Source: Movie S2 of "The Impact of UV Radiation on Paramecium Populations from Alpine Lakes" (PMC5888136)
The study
The authors cultured Paramecium cf. putrinum from a clear and a glacier-fed turbid alpine lake at 8 and 15 °C, exposed the ciliates to simulated solar radiation in well plates, and tested DNA damage, mortality and swimming behavior.

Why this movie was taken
It records swimming after 6 h without ultraviolet radiation (UVR). The caption covers both visible light only (PAR, UVR filtered out) and the dark control; no label in the two frames seen says which applies, or whether both are included. A companion movie shows ciliates after UVR + PAR. Live, unpreserved ciliates are seen in a single light-microscope view, with no stain or fluorescent marker described. The medium also held the food alga Cryptomonas; the small dark specks are not identified. Lake, temperature, magnification, scale and frame interval are not given. The file has 594 frames.

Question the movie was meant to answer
How do the ciliates move after 6 h without UVR (speed, paths, turning), for comparison with UVR-exposed ones?

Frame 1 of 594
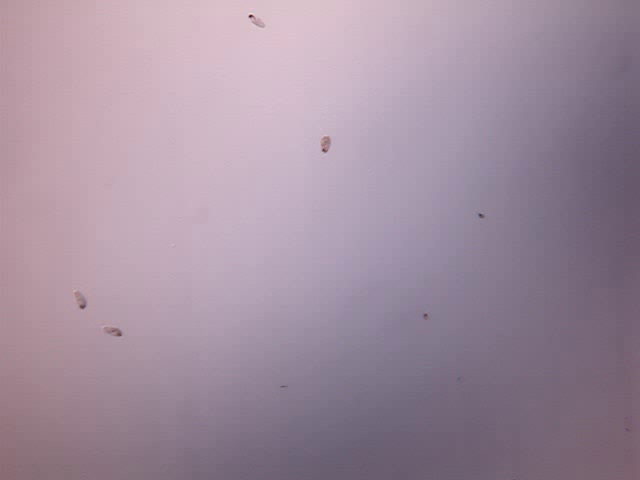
Four Paramecium cells have kept their intact, elongated form after 6 h without UVR, and they lie well apart at different orientations, with no swelling or rupture evident at this resolution. Each is a single cell driven by thousands of cilia, too fine to resolve here. In well-studied Paramecium species, obliquely beating cilia drive the cell forward along a helix while it rotates on its long axis. When the front hits an obstacle, calcium enters through voltage-gated channels in the ciliary membrane and reverses the beat; the cell backs up, pivots and sets off again. Hyperpolarization instead speeds forward beating. Swimming therefore reports on membrane excitability, ATP supply and the ciliary motors together.

UVR can damage DNA, but it can also harm proteins and membranes, so motility might falter before cells die. These unexposed animals set the baseline of speed, path and turning for that comparison.

The cytoplasm is mottled, with a dense patch near one end of most cells, probably food vacuoles or refractile crystals; unstained contrast cannot separate them, and the patch alone does not identify the front. The smaller specks could be Cryptomonas or debris. One still cannot show whether any cell is swimming, so normal motility remains to be tested.

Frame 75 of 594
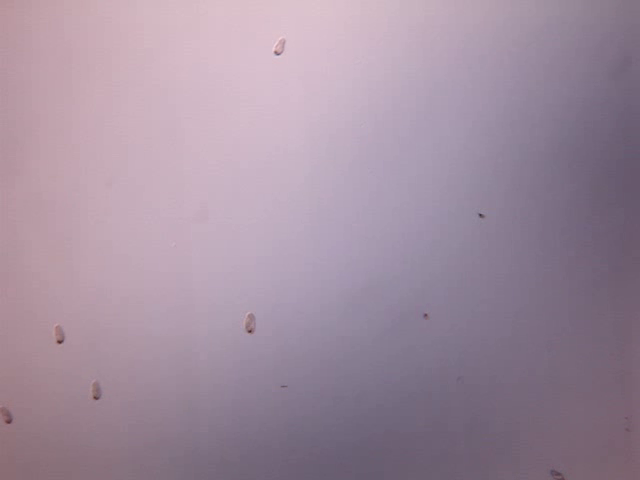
The Paramecium cells are actively swimming, so the cilia still have ATP and coordinate well enough to steer. The specks stay fixed while the cells move in different directions, which argues against bulk flow and makes those specks probably debris or settled algae.

The paths curve, all counterclockwise. The central cell makes a tight loop, looking short and bent as it tips, then travels many body lengths away, while the uppermost cell pivots almost on the spot and keeps turning locally.

The two neighbouring cells give the first encounter. One swings nearly in place until its dense end faces the other's; the dense ends meet and overlap for a few frames, then both cells swing further counterclockwise and part on different headings. They neither pass through on their old courses nor stay paired as conjugants would. Touch at the front can depolarize a Paramecium and, in its weak form, the avoiding reaction is only a swing of the anterior end without backward swimming [PMC8208649]; that could apply here, though the turn began before they met. Two more animals enter. One, at the lower-right edge, slips back about a quarter of a body length as it swings, perhaps a brief beat reversal.

The dense patch often lies at the leading end, suggesting it is anterior if the cells are swimming forward.

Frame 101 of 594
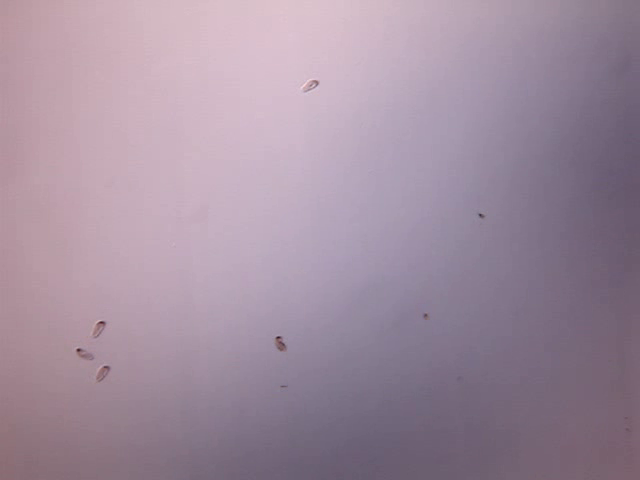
The Paramecium cells are turning mainly by continuous forward swimming, which strengthens the case for a built-in bias in ciliary thrust. All six veer in the same rotational sense, yet each follows its own arc: the leftmost cells and the uppermost cell swing through broad curves, while the central cell turns much more tightly before moving off. Separate centres and different radii argue against one shared vortex. The obliquely beating cilia and asymmetric body probably generate a turning torque; confinement near a surface could flatten the usual helix into arcs, though depth is not visible.

The dense patch keeps leading as headings change, further supporting an anterior position. Five of the cells show no clear backing-up, so these turns do not look like calcium-triggered avoiding reactions. The cell at the lower-right edge is a possible exception: its dense end draws back as it swings from facing right to facing up, but its rear is out of view. The central cell briefly looks shortened at its sharpest turn, perhaps because it tilts or bends; a very brief reversal there remains possible.

Three cells come close together as their arcs converge, but without visible contact this is not evidence of attraction or mating.

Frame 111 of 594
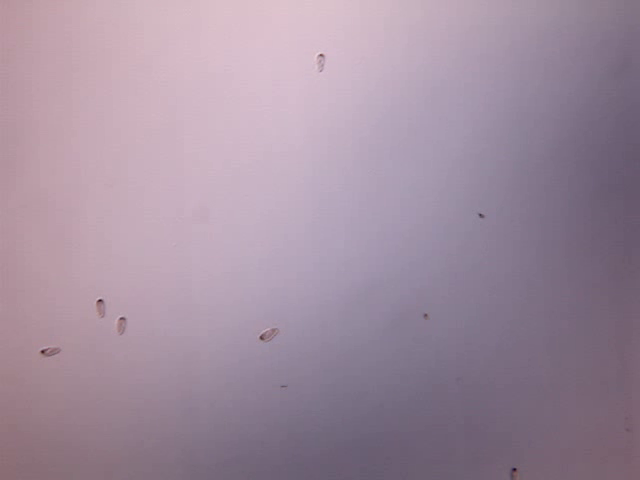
The Paramecium cells keep turning in the same sense, but how far each one travels while it turns differs widely, so forward thrust and turning torque are balanced differently from cell to cell. The central cell swings through roughly a right angle while advancing less than a body length. The lowest of the left-hand trio covers over two body lengths and turns least. Slower forward progress, a stronger ciliary asymmetry or swimming partly out of the focal plane could each explain the tight turn.

As it turns, the central cell goes from short and dark to long and pale. Its earlier shortening was therefore reversible, probably tilt, rolling or flexible bending rather than injury. Its heading rotates smoothly with no visible backing-up, which makes a reversal there less likely.

The trio separates as one cell leaves and the other two run nearly parallel, supporting chance convergence rather than attraction. A new animal enters from the lower edge, its dense end leading.

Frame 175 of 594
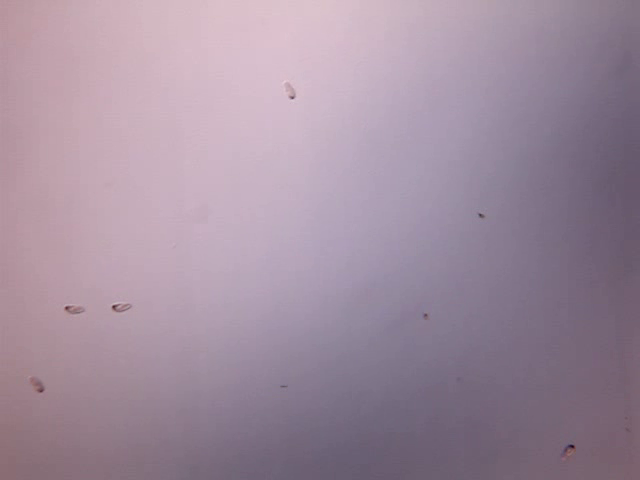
The Paramecium cells now complete whole loops, and one turn includes a clear back-up-and-pivot. A left-hand cell that has been swimming forward slows, slides back by about half a body length with its dense end still facing its old heading, and meanwhile swings counterclockwise through about half a circle before swimming off. That is the form of an avoiding reaction: calcium briefly reverses the ciliary beat, then forward beating resumes. Its nearest neighbour is already swimming away and no obstacle is visible, so it was probably spontaneous; in Paramecium tetraurelia such reactions also occur without contact, attributed to membrane-potential fluctuations [PMC10206458].

Other turning needs no reversal. Another left-hand cell makes almost a full forward circle several body lengths across, and the uppermost makes about one and a half turns within a small area. All keep the same rotational sense. A helix viewed end-on could also look circular, but these cells stay near focus around the loop, which favours cilia driving them along a surface. There, uneven drag plus the oblique beat probably supplies the torque.

The central cell, earlier the tightest turner, instead runs nearly straight for about six body lengths and leaves. Thrust and turning therefore vary within one cell over time, not only between cells; a change in membrane potential or loss of surface contact could explain the switch.

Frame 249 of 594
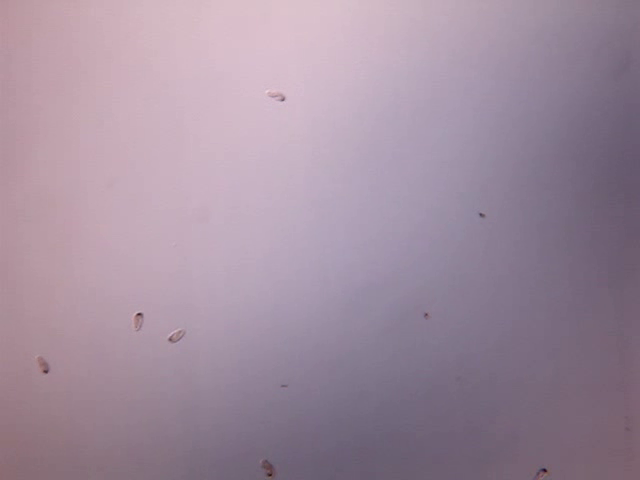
The Paramecium cells keep circling, and their loops suggest that forward speed does much to set loop size. Two left-hand cells each turn through roughly three quarters of a circle, but one covers a path about twelve body lengths long and the other about six. At comparable overall turning, the faster swimmer sweeps the wider arc, so thrust probably varies more between these two than turning torque does. Torque is not fixed either: the fast cell tightens sharply at the end, and the uppermost cell exceeds a full turn in a small area.

The third left-hand cell turns another way. It slows, slips back about a quarter of a body length while its dense end still faces its old heading, swings counterclockwise by more than a right angle, and swims off. A short calcium-driven beat reversal would do this. Its neighbour is well over two body lengths away, so no contact explains it.

A cell entering at the lower edge briefly turns short and dark, and its dense end then reappears on the opposite side. It has probably tipped end-on and flipped in depth before curving counterclockwise like the rest. After 6 h without UVR, then, these animals sustain forward beating but interrupt it with brief reversals.

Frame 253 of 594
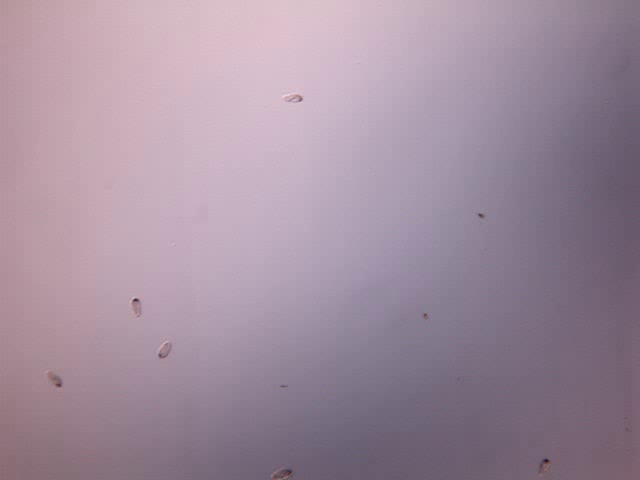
The Paramecium cells keep swimming forward, and over this short stretch turning rate differs between them more than speed does. The uppermost cell and the three left-hand cells each advance a little under one body length while their headings rotate only modestly. The cell at the lower edge covers a similar distance but swings through nearly a right angle. This qualifies the previous note: forward speed cannot alone set loop size, because turning torque also differs strongly between cells.

That lower cell goes from short and dark to long and pale as it turns, so its foreshortening was brief. It was probably pitching or rolling, and a tilted body could redirect oblique ciliary thrust sideways; tilt also makes its true path uncertain. Its heading sweeps round without visible backing-up, so a calcium-triggered reversal remains unlikely.

All turn counterclockwise in this view, yet two left-hand neighbours travel in nearly opposite directions, so each cell drives its own motion.

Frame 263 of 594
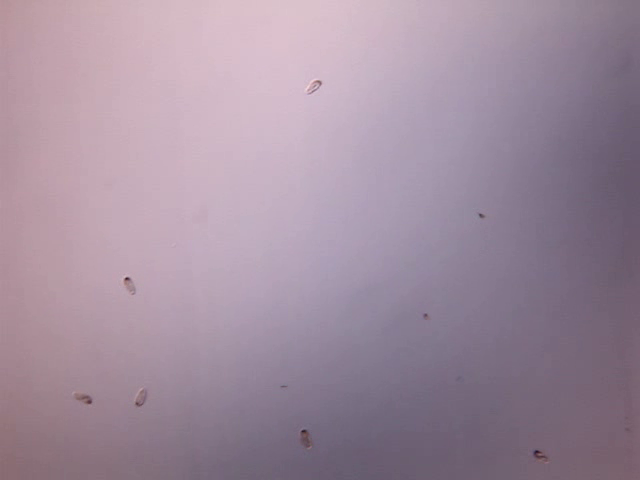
The Paramecium cells turn by a smooth, continuous bias in forward swimming, and this interval shows thrust and turning torque varying separately. The lower-edge cell and the rightmost cell both swing their headings through most of a right angle, yet the first advances about two body lengths and the second only about half of one. Conversely, the left-hand cell nearest the centre travels slightly farther than the lower-edge cell but barely turns.

The lower-edge cell stays elongated throughout this turn, which weakens my earlier suggestion that its tilt produced the sharp turning. It changes from narrow and pale to broader and darker, so it is probably rolling on its long axis, though uneven illumination contributes. Local differences in beat strength or direction, or unequal surface drag, could set each arc.

All headings still rotate counterclockwise, and no pause or backing-up interrupts them, so I see no avoiding reaction here.

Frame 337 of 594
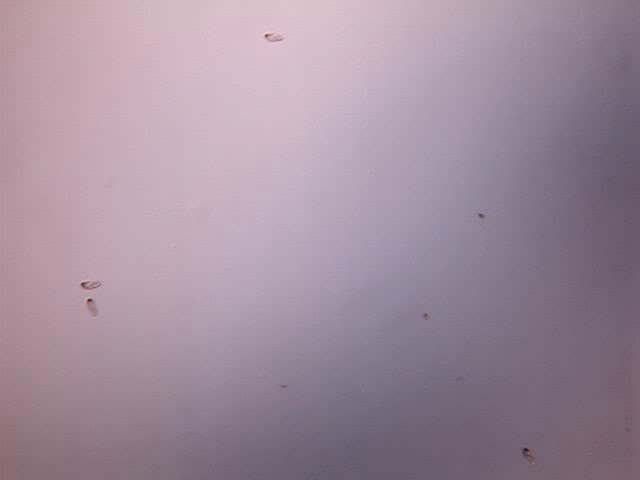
The Paramecium cells go on circling, and two neighbours now change course by different means. The lower of the two remaining left-hand cells first makes about a full turn within a couple of body lengths, then straightens and travels roughly four body lengths toward its neighbour. It stays elongated with the dense end leading, so it did not need a reversal to change course. A small change in membrane potential can alter ciliary beat angle and frequency in studied Paramecium species; weaker surface contact is the other likely cause.

The neighbour does back up. It halts with its dense end facing away from the other cell, slips rearward by roughly a third of a body length, swings counterclockwise through well over a right angle and sets off again. No obstacle is visible, so this looks like a spontaneous avoiding reaction, with calcium briefly reversing the beat.

That cell and the uppermost each turn through more than a full circle, but their loops drift by two or three body lengths. Local circling therefore still carries them to new places.

Two lower cells swim out of view. The rightmost also leaves, and a similar cell reappears nearby, dense end first, perhaps the same animal finishing a loop. The left-hand pair ends close together without visible contact.

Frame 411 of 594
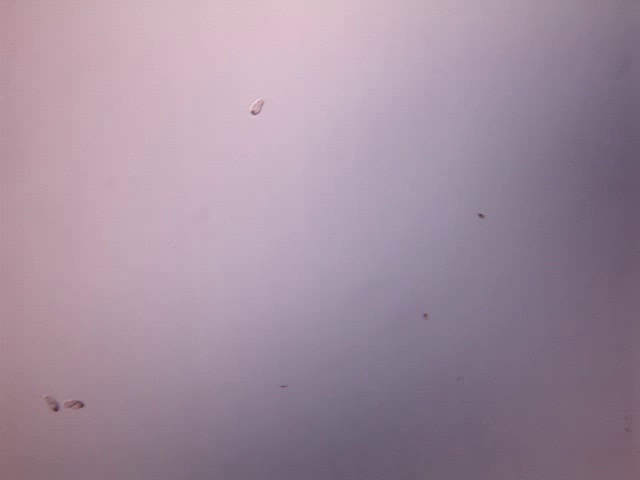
A Paramecium cell bumps its neighbour and turns away, the clearest contact-linked avoiding reaction so far. The left-hand cell heading for its neighbour brings its dense end up against the other's flank, stays there briefly, then drops back by about a quarter of a body length as it swings counterclockwise through nearly half a circle and swims off. In other Paramecium, touch at the front opens mechanosensitive channels, and the calcium that follows reverses the cilia [PMC8208649]. Such responses are not automatic: fewer than about one in twenty collisions between swimming paramecia set one off in earlier work [PMC10206458]. The neighbour keeps its heading, so only the cell touched at its front responds.

The same cell makes a second, equally sharp turn several body lengths from the neighbour. It halts, drifts back very slightly and swings through about half a circle, so contact is not required. It then runs about three body lengths before curving again.

The neighbour sweeps a steady arc about seven body lengths long, while the uppermost cell makes slightly more than one loop. Turning remains counterclockwise, and outside these turns the dense ends lead. The left-hand pair separates, then converges again without visible overlap.

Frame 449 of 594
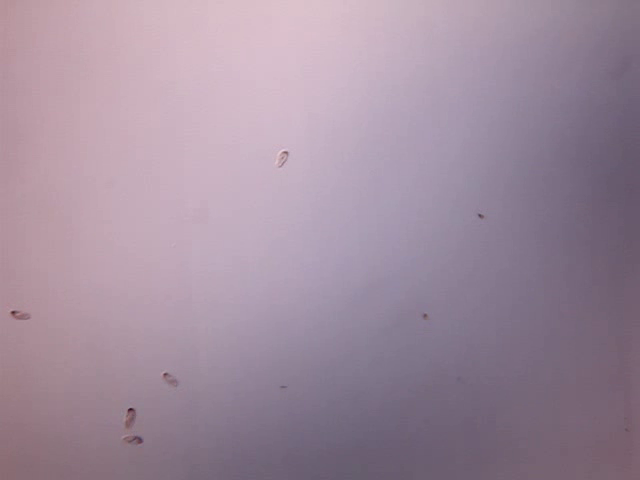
The Paramecium cells shift between cruising and turning, and the uppermost cell shows the two traded off within one swim. It first runs forward at a steady pace while its heading bends slowly, then slows to about half that speed as it swings counterclockwise faster, for roughly a half-turn in all. Probably part of the ciliary thrust is redirected into torque, through a changed beat angle or closer surface contact. No backing-up is evident.

The left-hand pair separates: one cell sweeps a half-turn over about five body lengths, while the other curves gently in nearly the opposite direction. Such divergent courses show each cell driving its own motion.

Two faster cells enter from the lower edge. The second covers about three body lengths while its slow neighbour advances less than one. Its body overlaps the neighbour's front end and emerges on the far side without stopping, so the two probably pass at different depths or only graze. Its heading swings slightly clockwise as it crosses, an exception to the usual sense; a glancing contact could have deflected it, or it was already rolling. The neighbour keeps going with no avoiding reaction.

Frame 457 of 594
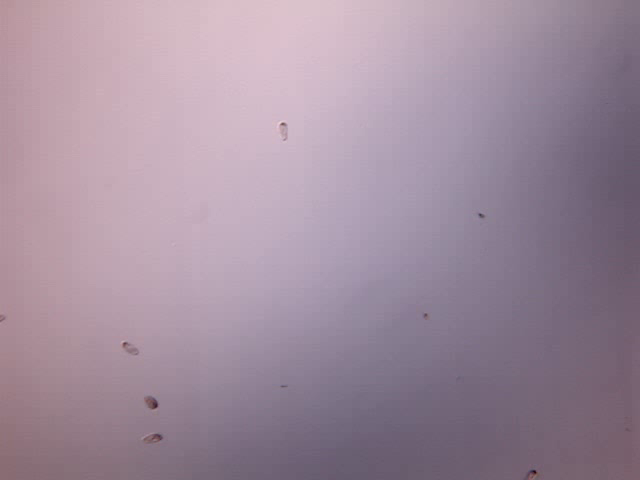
A Paramecium cell near the lower left turns sharply without backing up, so this is either a weak avoiding reaction or steering by forward thrust. The faster cell that had just crossed its slow neighbour swims more than a body length towards the cell ahead, dense end leading. With only a narrow gap left, it slows to about a third of its pace and pivots clockwise by more than a right angle, ending short and dark as it probably tilts out of plane. Frame by frame its body never moves rearward, and contact is not resolved. In other Paramecium a weak stimulus can swing the front with no backward swimming [PMC8208649], which fits; but a fast cell rolling along a tight helix could look the same.

This clear clockwise turn means the counterclockwise rule is a common bias, not a fixed handedness of every swim.

The cell ahead continues for about two body lengths on an almost unchanged heading, so the encounter did not visibly disturb it. The slow neighbour and the uppermost cell advance about one body length with modest counterclockwise turns. The leftmost cell swims out of view, and another enters at the lower edge, dense end first.

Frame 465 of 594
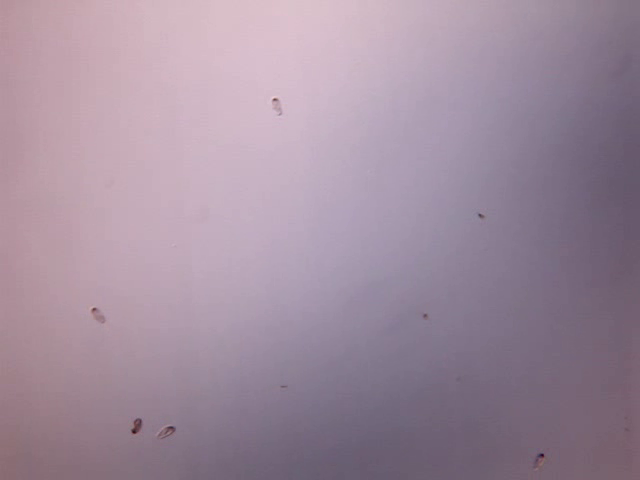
The Paramecium cell that slowed and pivoted is swimming forward again, and it is still turning clockwise. Dense end leading, it travels a little over one body length away from the cell it had approached while its heading swings by well over half a right angle. A weak avoiding reaction should end once calcium is cleared from the cilia; this turning goes on after forward speed returns, so one continuous rolling, helical swim looks at least as likely. The cell goes from broad to narrow and elongated, then short and dark again, which fits rolling or tilting.

It passes close beside its slow neighbour, which creeps less than a body length, turning slightly counterclockwise.

The cell ahead covers about two body lengths while bending modestly clockwise, a second exception to the common bias. The uppermost cell keeps its slight counterclockwise turn, so turning sense differs between cells at the same moment.

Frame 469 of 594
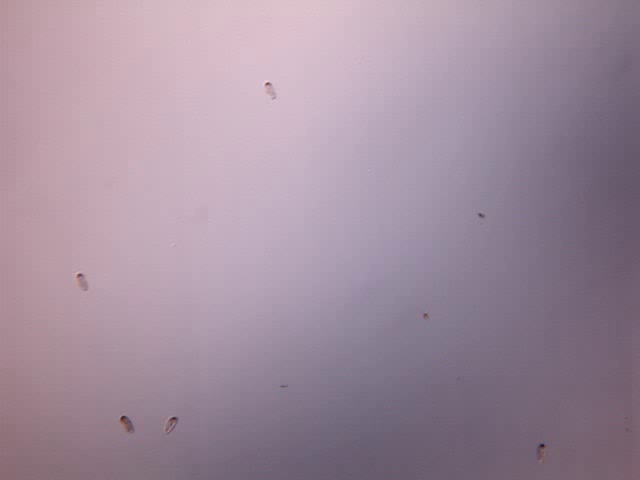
The Paramecium cell that pivoted earlier reorients again, beside its slow neighbour. Its dense end swings from facing down-left to facing up-left while the cell drifts only about half a body length away. Midway it looks almost round and dark, then lengthens again, so it probably tips nearly end-on and comes back into the plane. The apparent clockwise turn may therefore be partly a flip in depth. Together with the previous two turns it closes most of a clockwise loop only a body length or two across, as a cell swimming a steep helix seen nearly along its axis would. Repeated weak avoiding reactions could also give such a series, but no backing-up along the body is resolved, and no contact is seen.

The neighbour and the lower right-hand cell creep about half a body length with slight counterclockwise turns. The cell ahead cruises between one and two body lengths, bending slightly clockwise, so the large reorientation is confined to one cell.

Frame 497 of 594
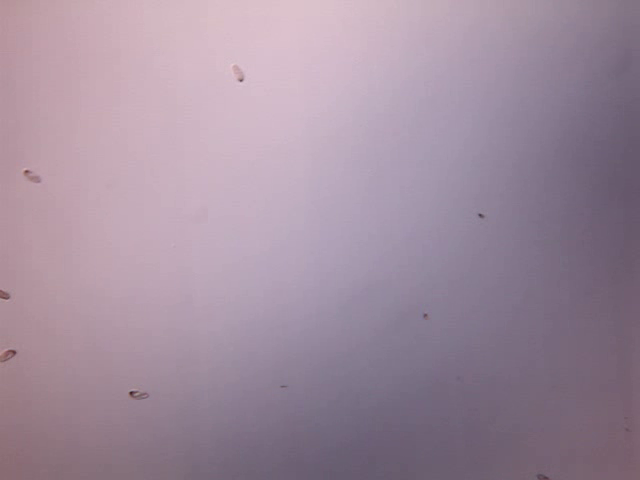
The Paramecium cells show two swimming modes side by side: steady counterclockwise circling, and a weaving forward run in the cell that pivoted earlier. That cell, dense end leading, covers roughly eight body lengths without stopping. Its heading swings counterclockwise to the left, then clockwise to upward, while it alternates between long and short, so it is probably rolling along a wide helix seen from the side. This further weakens a reading of its earlier clockwise turns as calcium-triggered reversals. It appears to be leaving at the left edge as another cell enters below it.

The slow neighbour turns counterclockwise by over a right angle within about three body lengths. The lower right-hand cell makes more than a half-turn in less distance, and the uppermost slows through a similar turn, then speeds up. The cell formerly ahead now bends gently counterclockwise, so its clockwise course was temporary. Closer surface contact could favour circling, and open water the helix, but depth remains unseen.

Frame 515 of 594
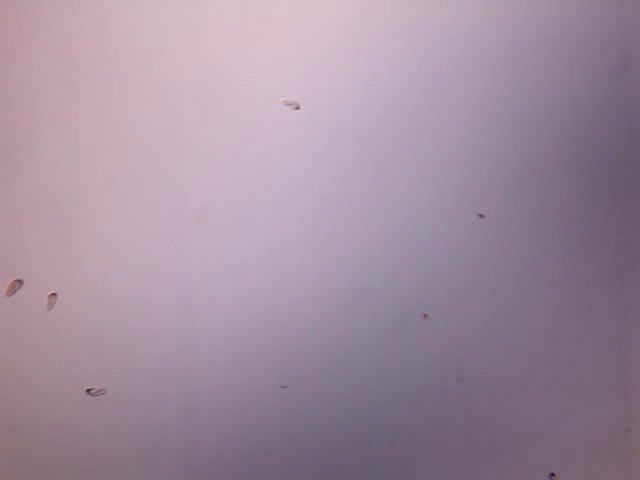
The Paramecium cells are cruising steadily, with no stop-and-turn, and mild counterclockwise steering dominates again. The uppermost cell covers about three body lengths and the recently entered left-hand cell slightly more, each bending by roughly half a right angle with the dense end leading. Their smooth arcs need only a small, persistent imbalance in ciliary thrust.

The lower cell instead runs almost straight for about two body lengths. Its pale interior and curved dark line, possibly the oral groove, keep nearly the same appearance, so it is probably not rolling. That suggests it is gliding along a surface with one side facing it. If so, surface contact alone does not enforce circling, which weakens my earlier contrast between surface circles and open-water helices.

One cell leaves at the left edge. Another enters below it at about twice its neighbour's pace, dense end first, near where the weaving cell was departing; it could be that animal returning, but identity is lost offscreen.

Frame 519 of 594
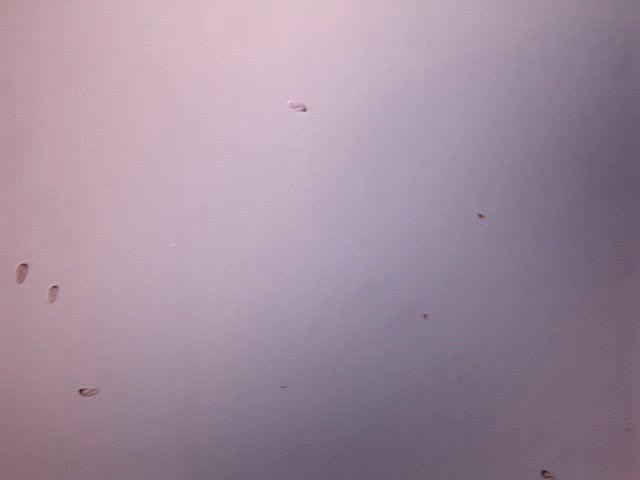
The Paramecium cells keep cruising without a stop or reversal, and the animal at the left edge shows that faster swimming does not have to straighten a path. It covers about three-quarters of a body length, roughly twice its neighbour's distance, yet its heading swings counterclockwise by about 20 degrees while the neighbour barely turns. Stronger thrust and stronger turning torque can therefore occur in the same cell, probably because its cilia beat faster while keeping an uneven beat across the body. It overtakes the neighbour without visible contact or deflection.

The lower cell still runs straight for about a third of a body length with its internal dark line unchanged, which supports gliding without rolling, though this stretch is short. The uppermost cell advances a similar distance with only slight counterclockwise bending. All cells take shorter steps late in the interval in about the same proportion, so uneven frame timing, not shared ciliary slowing, is likely.

At the lower-right edge another cell moves further into view, dense end first.

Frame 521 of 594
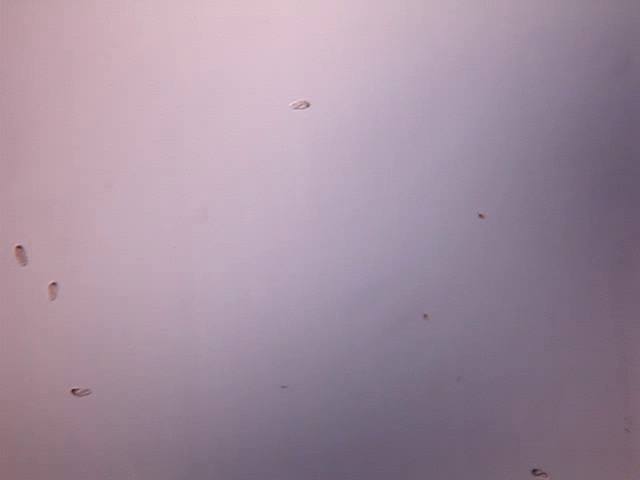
The Paramecium cells now separate thrust from turning more clearly. The uppermost cell advances only about a sixth of a body length, yet its heading swings counterclockwise by roughly 20 degrees. The leftmost cell turns only somewhat more, about 30 degrees, while covering most of a body length. Strong turning therefore does not need fast swimming; the uppermost cell's cilia are probably pushing unevenly round the body with little net forward thrust. Its internal line also becomes clearer, so it may be rolling slightly.

The uppermost cell and the leftmost cell's neighbour have slowed relative to the others: the lower cell still runs straight for about a third of a body length, but these two move only about half as far. Uneven frame timing would slow every cell alike, so a drop in ciliary thrust, greater surface drag or movement in depth is likelier, although their displacements are small. The neighbour bends slightly counterclockwise.

The lower-right cell keeps entering, dense end first, and no cell visibly stops or backs up.

